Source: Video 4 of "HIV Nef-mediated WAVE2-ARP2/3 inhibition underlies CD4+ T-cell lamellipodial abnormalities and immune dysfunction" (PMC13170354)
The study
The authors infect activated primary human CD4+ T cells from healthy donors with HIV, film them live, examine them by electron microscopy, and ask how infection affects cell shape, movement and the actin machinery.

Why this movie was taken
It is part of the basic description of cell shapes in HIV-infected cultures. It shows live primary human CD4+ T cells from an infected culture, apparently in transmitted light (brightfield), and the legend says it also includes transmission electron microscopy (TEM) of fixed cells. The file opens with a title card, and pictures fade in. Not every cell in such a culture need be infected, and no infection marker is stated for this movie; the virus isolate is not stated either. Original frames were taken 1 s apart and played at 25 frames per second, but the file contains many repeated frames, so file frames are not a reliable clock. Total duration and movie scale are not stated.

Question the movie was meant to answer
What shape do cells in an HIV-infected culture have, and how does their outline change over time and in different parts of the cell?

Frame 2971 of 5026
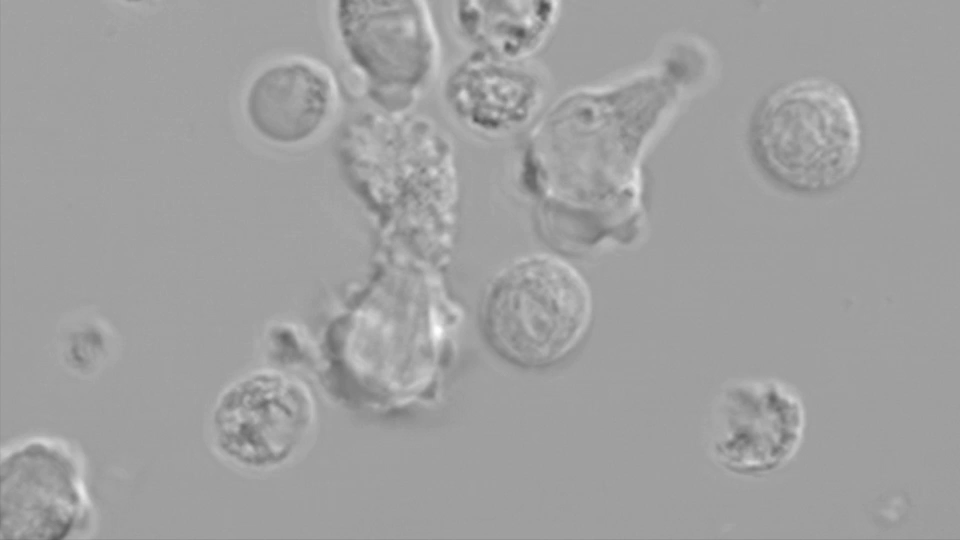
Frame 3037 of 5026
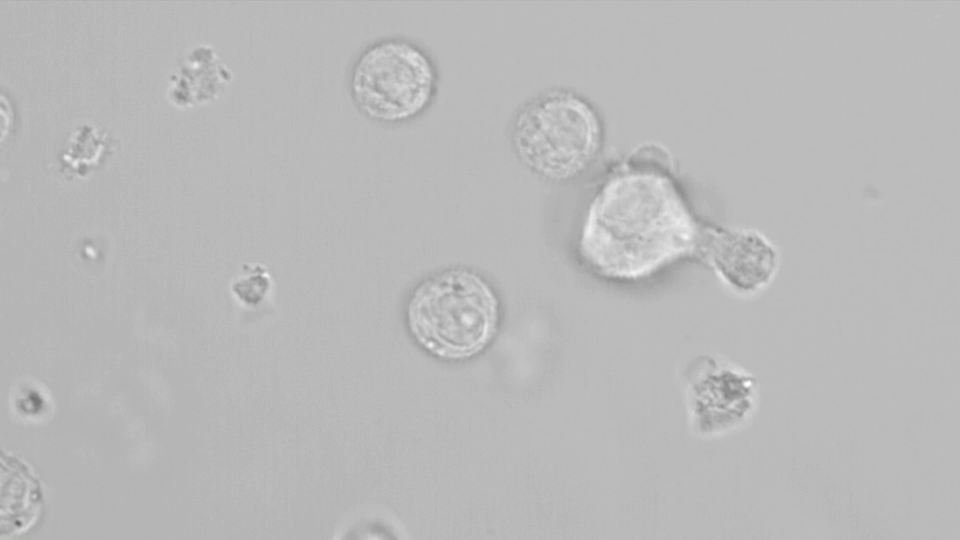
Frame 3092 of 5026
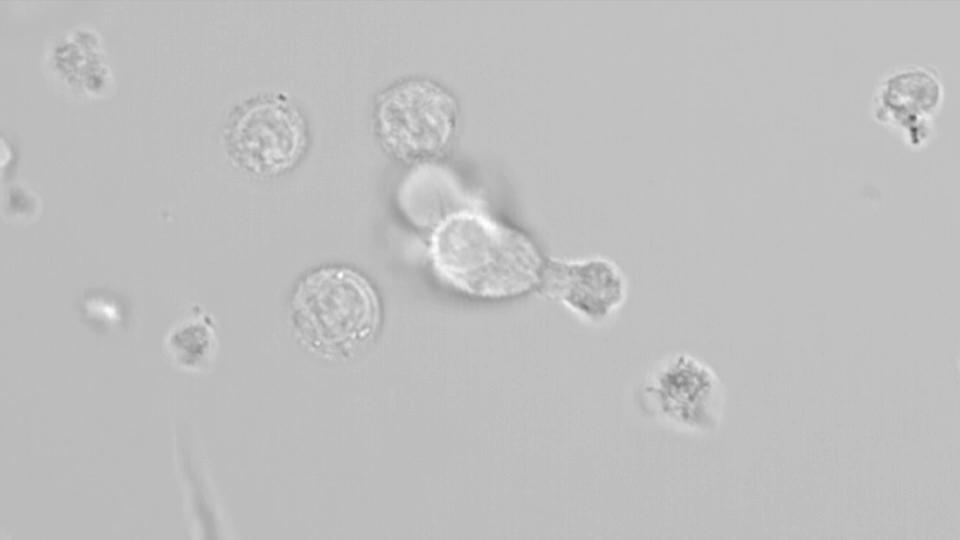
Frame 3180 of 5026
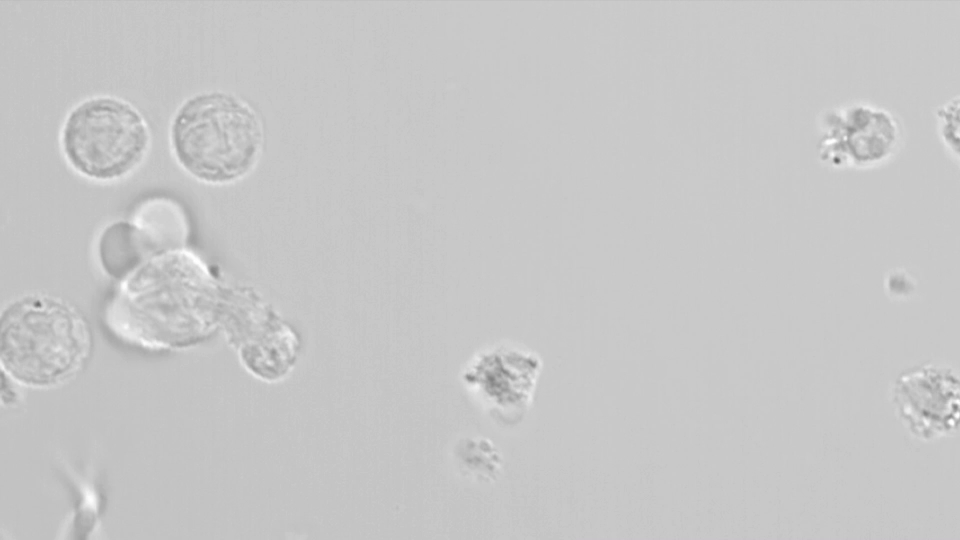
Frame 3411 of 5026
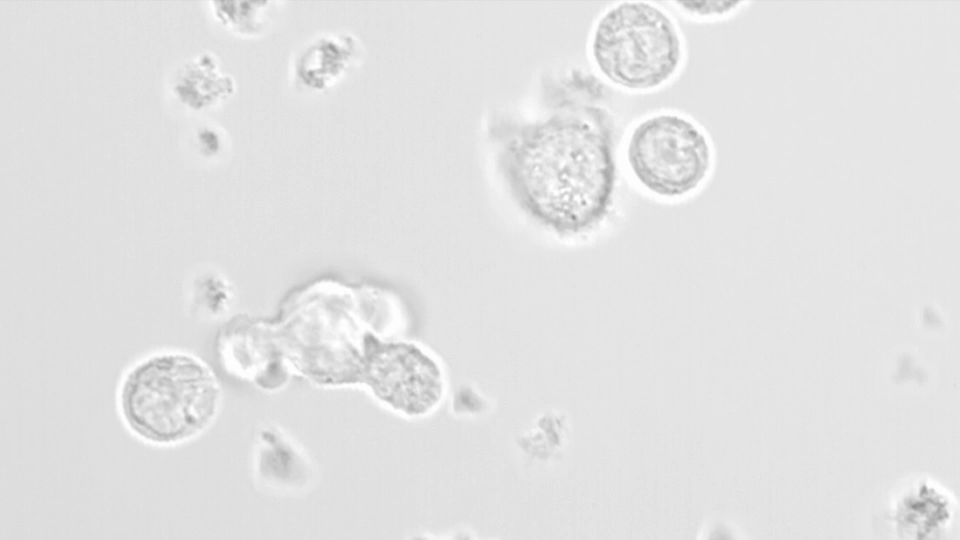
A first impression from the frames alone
Rear compaction may be hydraulically coupled to front blebbing. Seen: in three fields a long or thick granular rear becomes a shorter or narrower knob, while the front gains a clear lobe (2912 to 2971), more lobes (3331 to 3411) or a larger dome (4447 to 4587). Established: contraction at one place can drive cytosol into blebs elsewhere. Inference: squeezing of the uropod-like rear may set the timing of front blebs. The notes treat rear and front changes mostly as separate processes, one fast and one slow. Caution: column-like rears also coexist with domes (3180, 3331), and rotation or loss of an overlapping cell could mimic compaction.

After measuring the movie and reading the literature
Rear squeezing does not visibly time front blebs
In five blebbing T cells from an HIV-infected culture, front bubbles came and went faster than the rear changed, and four of the five cells showed no sign that a shrinking rear goes with bigger front bubbles; one cell gave a weak, unconfirmed hint.

Some needed tests cannot be run here: full frame rate, volume imaging and myosin perturbation. The mechanism is therefore untested; only shapes over time can be judged.

The first reader saw, in three pairs of frames, a long or thick rear become a smaller knob while the front gained a bleb, and proposed that squeezing the rear pumps cytosol forward and times the front blebs.

Of the three pairs, one holds well, one partly and one is contradicted by its own sequence. In cell B (3331 to 3412) the granular rear shortens from 103 to 85 px and bleb area rises, but earlier in the same cell the rear shortened while blebs vanished. In cell C (4447 to 4591) the rear thins but hardly shortens, and the first frame is out of focus at the rear. In cell F, one stored frame before the bleb-free start, the rear was equally long and the blebs larger than at the end; when the rear was shortest there was little or no bleb. Focus also changes in that interval.

I measured rear and blebs by hand in 74 frames from five cells. In 5 of 5, blebs changed more per sampled step (31-94%) than rear length (6-13%). After the rear shortened by at least 13%, the front was larger in 77 of 160 frame pairs and smaller in 83. Same-frame correlation was null (pooled 0.08, p for a negative value 0.76), as was shortening rate against the blebs at the end of the step (pooled -0.05, p 0.69). A lag-2 hint (-0.20, uncorrected p 0.05) disappeared when lags were matched in file frames (familywise p 0.84).

One of five cells, B, does favour the proposal: rate against blebs 0.43, prior rear length against next bleb 0.50, and larger blebs after shortening than lengthening steps (4963 against 3120 px2). I could not confirm this independently, and four of five cells do not share the rate result. An automatic analysis that strongly favoured coupling was an artefact of dividing one outline in two.

The timing rule is thus not supported in these five cells, but not refuted: blebs turn over at the stored spacing, outlines are two-dimensional and out-of-focus blebs are missed. Cytoplasm moving from the contracting body into a bleb is already measured in germ cells (PMC6391022), and pressure-driven front blebs are described in ARP3-depleted T cells (PMC7028084).

The source paper shows front blebbing with an extended uropod and attributes it to ARP2/3; I found no rear-front analysis in the passages read, Figs 1-3 or the legends. The same shape appears in the EGFP and CK-666 movies, unmeasured.

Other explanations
The percentages answer different questions and do not add up.

1. Rear contraction times front blebs (the proposal), about 8-10%. For: B (1 of 5 cells); 2 of 3 selected pairs; rear volume SD 40-85k px3 in A-D, so the volume budget is possible. Against: 4 of 5 cells, pooled and matched-lag nulls; F contradicts its own pair; F's rear is too small to fill the blebs (SD 8k vs 82k px3).

2. Global pressure with local cortical failure, rear a minor source of cytosol, about 50% (inside the 75%). For: published bleb mechanics; blebs cycle beside a persistent rear. Against: pressure not measured.

3. Tilt, rotation and focus as the main cause of apparent rear changes, about 30%. For: out-of-focus rear at 4447/4483, contrast change 2944-2953, axis swing in B. Against: B's rear is sharp in most frames of 3313-3421.

4. Uropod retraction during movement, unrelated to blebs, about 15%. Not testable: the view is recentred.

5. Loss of an overlapping cell, under 5%. No cell separates from the rear of B or C in the sampled frames. Cell E touches a neighbour and was excluded.

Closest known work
NEAREST OPENED: PMC6391022, zebrafish germ cells: a bleb fills by cytoplasmic inflow at constant cell volume, with cell-body contraction and flow vectors at the back at the moment of bleb expansion. Same: material redistributed within the cell into a bleb. Different: cell type, measured flow and volume, fast imaging. Left as new here: nothing shown; only an untested hint in one T cell.

Others:
- PMC7028084 (opened): Arp3-knockdown primary CD8 T cells, blebs always at the leading edge, contractile force said to be transmitted there by hydrostatic pressure. Same phenotype and general mechanism; no rear-front time relation in the passages read.
- PMC10635396 (opened): THP-1 monocytes in channels, front blebs with rear contraction judged from curvature; confined, not HIV.
- PMC9337749 (opened): review of pressure-driven blebs and of models placing them at the front.
- PMC2808253 (abstract only): T cells without microtubules bleb and lack a stable uropod.
- PMC7480866 (abstract only): model of rear-squeezing migration.

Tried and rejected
- Automatic segmentation with a neck cut: halo merged neighbours and the neck jumped; its rho of -0.62 and -0.96 come from splitting one outline in two. Discarded although it favoured the proposal.
- Dark-area segmentation in B: disagreed with hand length (rho -0.46); its rate vs blebs was -0.19. Discarded.
- Ray-based edge in B: rate vs blebs +0.41, prior length vs next bleb +0.60; reuses hand neck points, uses slightly different retyped bleb areas, and the contour missed in a few frames. Not independent.
- Step-based lag 2: -0.20, negative in 4 of 5 cells; rejected after matching lags in file frames.
- B prior rear length vs next bleb: pooled +0.15, p 0.10.
- Cell E and the left-hand cell of 2476-2971: not measured (neighbour contact or unclear neck).

